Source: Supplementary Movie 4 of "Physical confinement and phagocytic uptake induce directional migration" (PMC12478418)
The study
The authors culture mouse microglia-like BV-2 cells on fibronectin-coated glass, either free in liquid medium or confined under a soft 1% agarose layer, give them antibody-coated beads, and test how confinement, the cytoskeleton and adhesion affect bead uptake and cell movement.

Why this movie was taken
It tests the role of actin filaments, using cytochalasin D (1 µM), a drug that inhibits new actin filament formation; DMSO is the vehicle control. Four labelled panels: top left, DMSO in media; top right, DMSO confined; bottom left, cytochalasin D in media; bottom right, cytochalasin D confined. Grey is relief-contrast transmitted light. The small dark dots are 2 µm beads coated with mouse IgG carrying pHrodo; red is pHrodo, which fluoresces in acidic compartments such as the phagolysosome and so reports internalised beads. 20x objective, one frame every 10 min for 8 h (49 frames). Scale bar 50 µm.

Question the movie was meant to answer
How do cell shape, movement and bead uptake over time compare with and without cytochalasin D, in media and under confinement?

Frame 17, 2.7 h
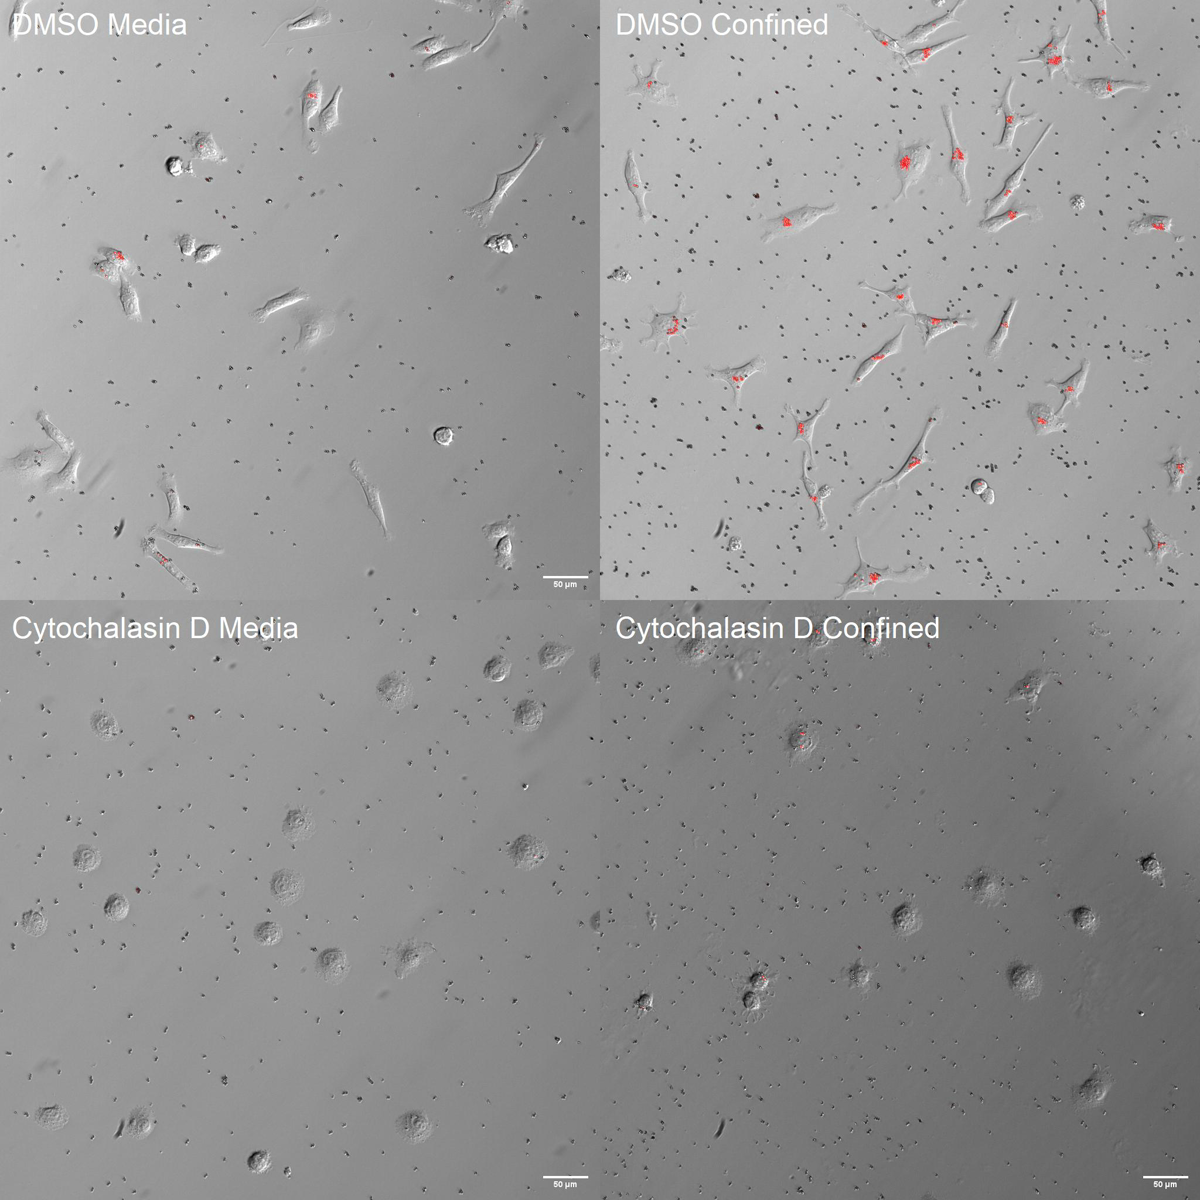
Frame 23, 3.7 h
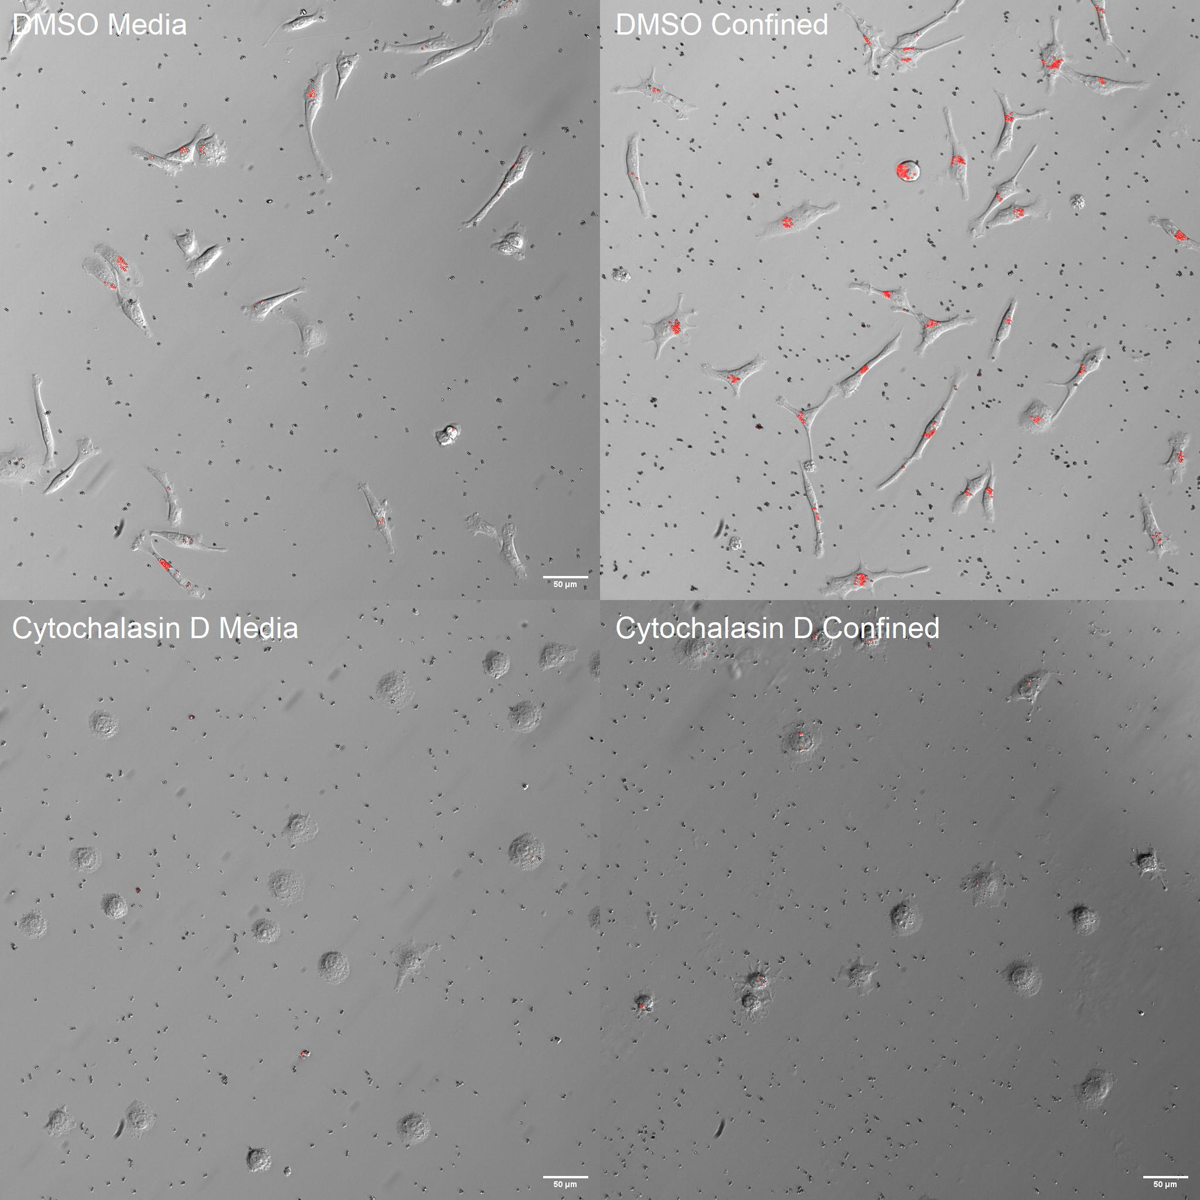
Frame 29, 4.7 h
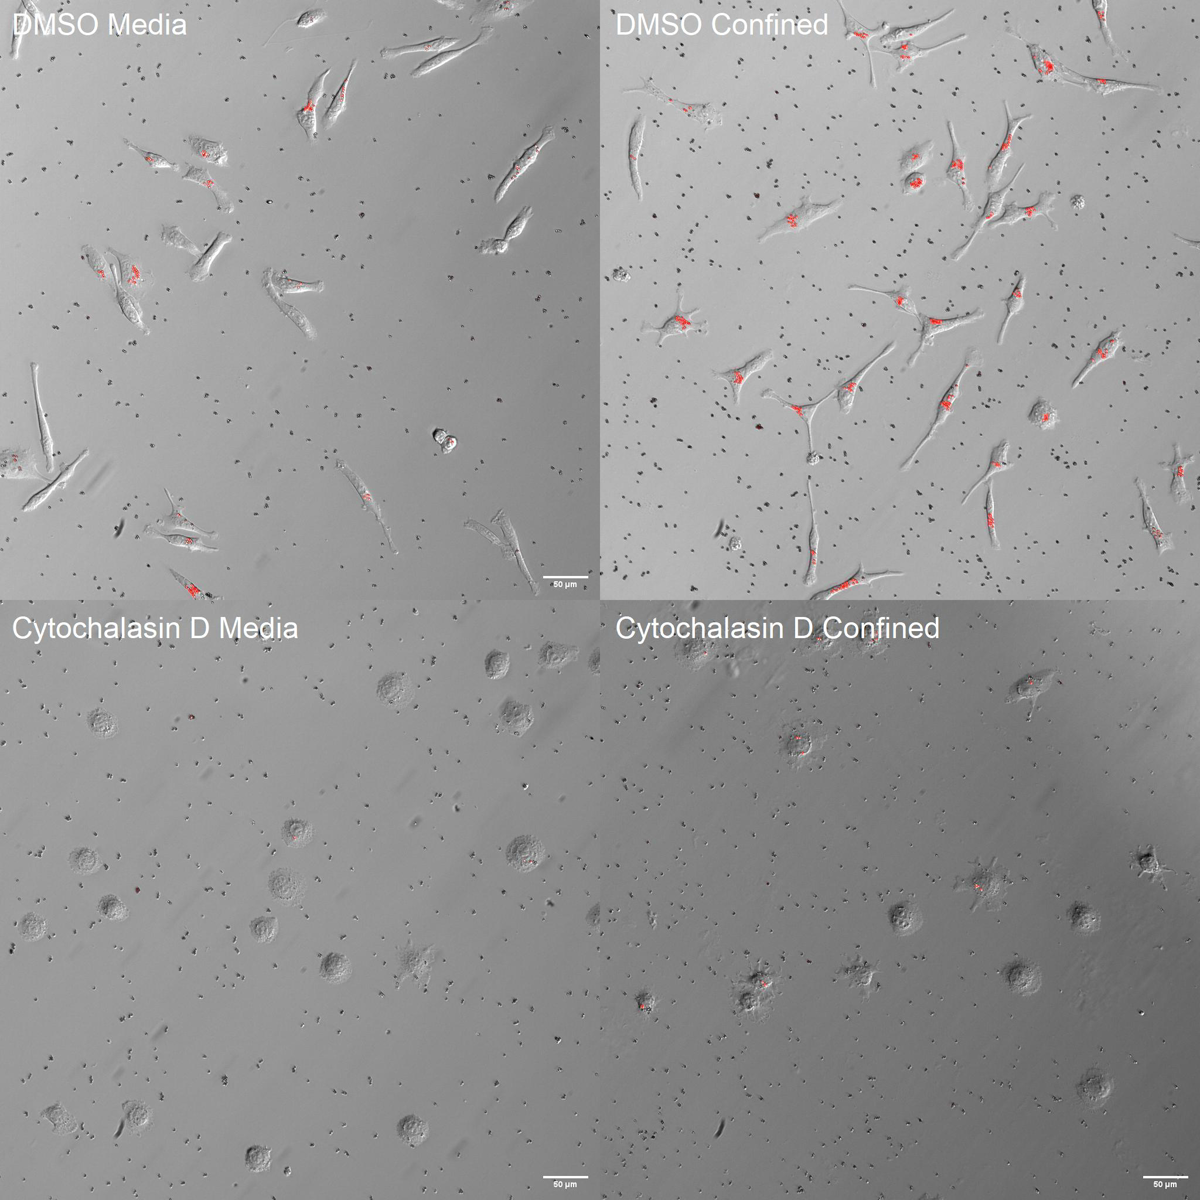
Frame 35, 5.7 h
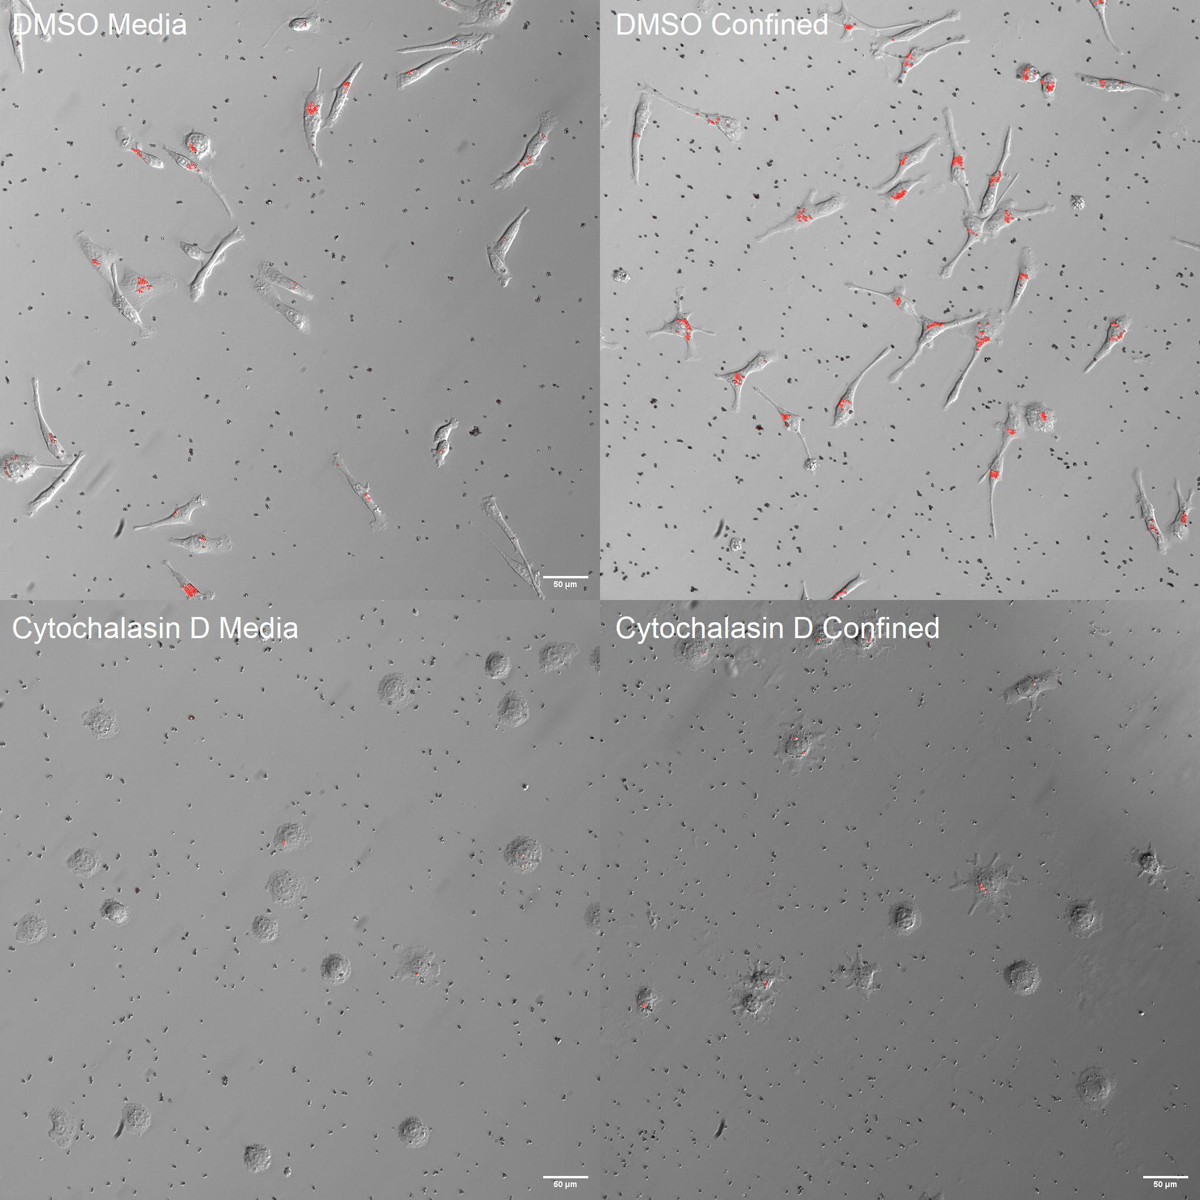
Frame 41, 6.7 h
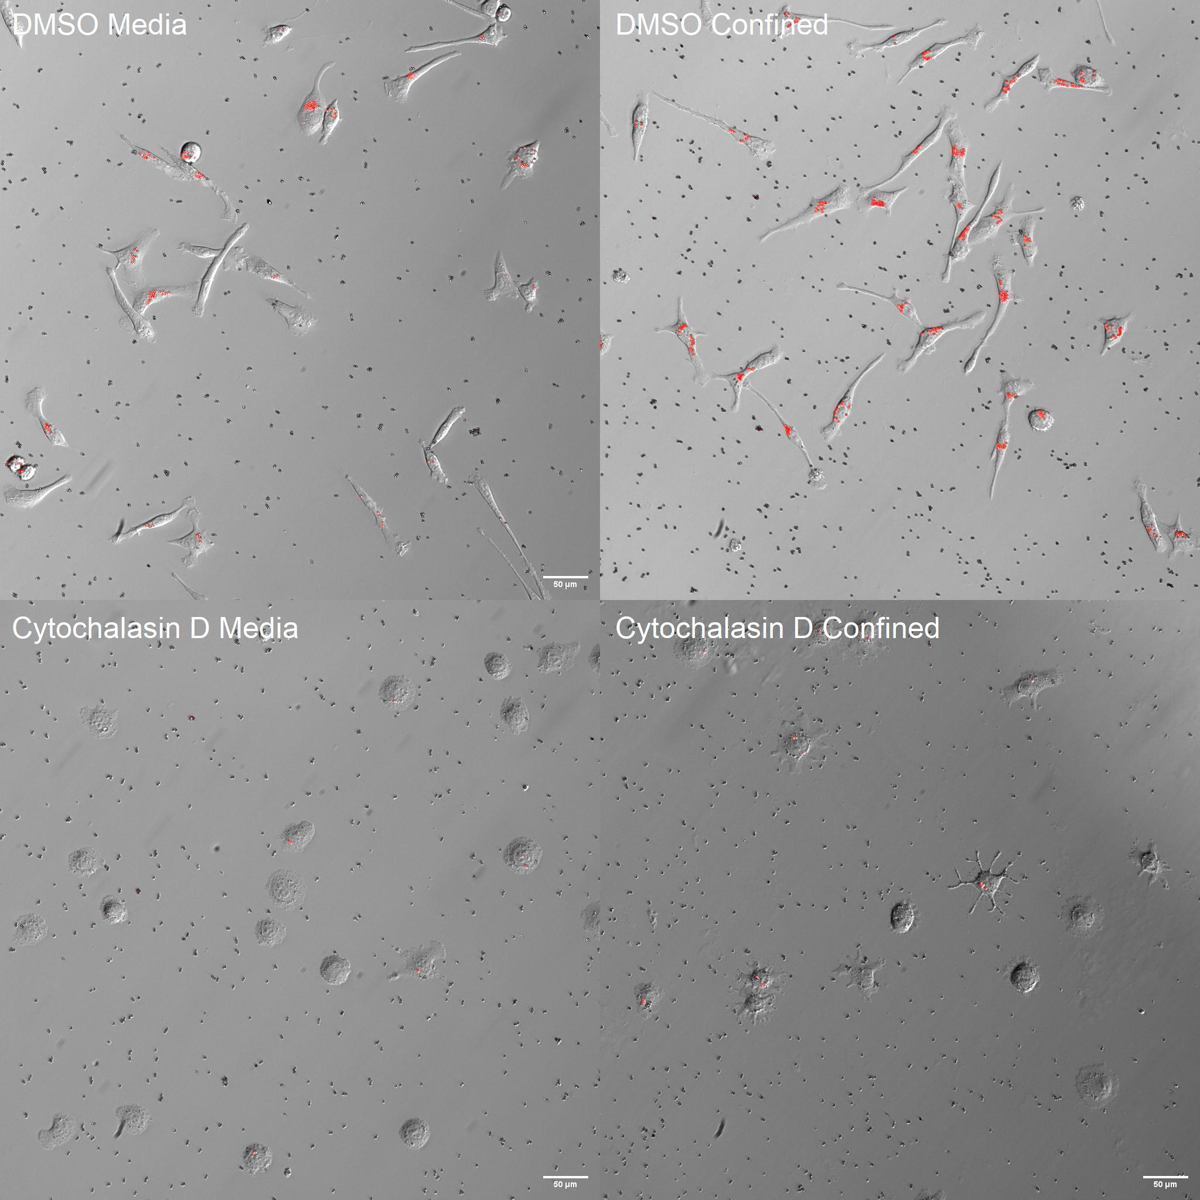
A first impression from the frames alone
Confinement lets actin-inhibited cells grow radial spikes and long arms without travelling. Seen: treated cells start mostly round in both settings. Under agarose a growing number gain fringes from about 2.7 h, then radial spikes or branched arms, and the touching pair becomes a spiky clump by 8 h. Treated cells in media mostly stay smooth or become lopsided. In the clearest case the arms lengthen beyond a body that has not shrunk, so retraction alone does not explain them. Established: cytochalasins can make cells arborise as the body collapses around microtubule-supported processes. Inference: agarose may flatten a weakened cortex and bring microtubule ends to the edge, so they push out arms. These arms would be uncoupled from movement because actin-based traction is missing. The confinement dependence is not explained by the background.

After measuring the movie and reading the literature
Drug-treated cells under gel slowly grow arms
In one field of microglia-like cells given an actin-blocking drug under soft gel, 6 of 13 scorable cells slowly pushed out three or more narrow arms while staying roughly in place, against 1 or 2 of 18 in one field in liquid; whether the gel causes this, and what drives the arms, is untested.

Six of thirteen scorable cytochalasin D cells under agarose gain three or more narrow arms over eight hours; in liquid it is one of eighteen, or two on a lenient count (Fisher p = 0.012 to 0.043). What is missing comes first: there is one field per condition, the score was by eye and unblinded, and there is no tubulin or actin image, no microtubule drug and no replicate. The cause is therefore untested.

An automated outline gives partial support. At frames 45-49 confined cells have more appendages (median 2.5 v 1, p = 0.008) and lower solidity (0.80 v 0.88, p = 0.0016). At frames 37-41 neither differs significantly (p = 0.105 and 0.06), and maximum extension differs in neither window. More arms, late, is supported; longer arms across cells is not.

The arms are real outgrowth where they can be followed. In the clearest cell one tip moves from 23 to 41 µm from the body centre between frames 17 and 39, while body area rises from 1844 to 2924 µm². Two other cells also extend arms. The panel does not drift. Five well-tracked bodies shift by 7 µm or less.

The first account needs correcting. Fringes begin before 2.7 h in some cells. The thin-armed stage of the best cell is the web withdrawing around fixed tips, after which the cell fragments. A treated cell in liquid also makes arms. Seven of thirteen confined cells do not qualify.

The nearest known result is the finger-shaped fibroblast in cytochalasin B, with microtubule bundles and no visible actin cortex (PMC4847871). That process, made more frequent by flattening under gel, is my leading account. In the Arp2/3-inhibitor movie, confined cells likewise carry long processes while those in liquid stay mostly round.

Weaker drug action under gel is the main rival: cells and beads enter in drug-free fluid and uptake is partly rescued. The published version tested inactivation of the drug by gel and found conditioned media still inhibitory, and treated cells are equally slow in both settings. Neither test examines shape, and vehicle cells make arms too, so some remaining actin could still produce them.

The paper reports low movement and partly rescued uptake, but in the text and figures read it does not describe these shapes. This is a modest, unreported case of a known cytochalasin response; replicate fields with nocodazole and tubulin imaging would decide what drives it.

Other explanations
1. Residual or recovering actin at the cell under agarose, about 25%. FOR: cells and beads are injected in drug-free fluid into drug-cast gel; uptake is partly rescued under gel; vehicle cells make arms. AGAINST: the authors raised this and found media conditioned on drug-containing gel inhibited unconfined cells similarly to direct drug (PMC12486203, Fig. S4E text); treated velocity and distance are the same in media and confined (Fig. S3E, ns). Not removed: the conditioned-media test is described for inhibition, not shape, and 1 µM cytochalasin D need not abolish actin in either setting.
2. Field or cell-state sampling, about 20%: one field per condition, unblinded score, non-significant at frames 37-41.
3. Pure retraction, under 5% for outgrowth (area grows while tips advance); correct for cell A after frame 37.
4. Death: explains the end of cell A, not the arms of B, C, D and P.
5. Beads pulling or mimicking arms, under 5% as cause: A's SW and NNE arms have no bead at the tip; beads do inflate the automated counts in both panels.

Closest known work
PMC4847871 (opened), the nearest: chick fibroblasts in cytochalasin B become finger-shaped or 'arborized', 3-10 protrusions, microtubule bundles, no visible F-actin cortex. Same: several narrow processes under actin inhibition. Differs: cytochalasin B, 72 h, unconfined, giant multinucleate cells. Left as new: the same kind of shape in a microglia-like line under soft gel within 8 h, seen more often than in liquid in one pair of fields.
PMC6805013 (abstract in a check, opened by keyword): confinement rescues neutrophils lacking WAVE or Arp2/3 by bleb-based movement. Differs: blebs and movement, not stationary arms.
PMC12486203 (opened): published source; uptake partly resists cytochalasin D under gel, no arm account found.
PMC7265309 (abstract only): microtubules control protrusion retraction in dendritic cells; no cytochalasin arms in the abstract.

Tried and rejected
First automatic segmentation: merged with beads, label and shading in the confined panel; its shape comparison was dropped. Second: better outlines, used, but beads remain attached and H and F fringes are cut imperfectly; its non-significant results are reported above. Tip tracing for arm E (bead) and flickers in W, NNW, NNE discarded in favour of the kymograph edge. D lower-right and P left kymographs were blocked by stationary beads. Pure retraction rejected for frames 17-38. Searches found no closer match, but cover only titles and abstracts of open papers; older cytochalasin literature is largely absent.

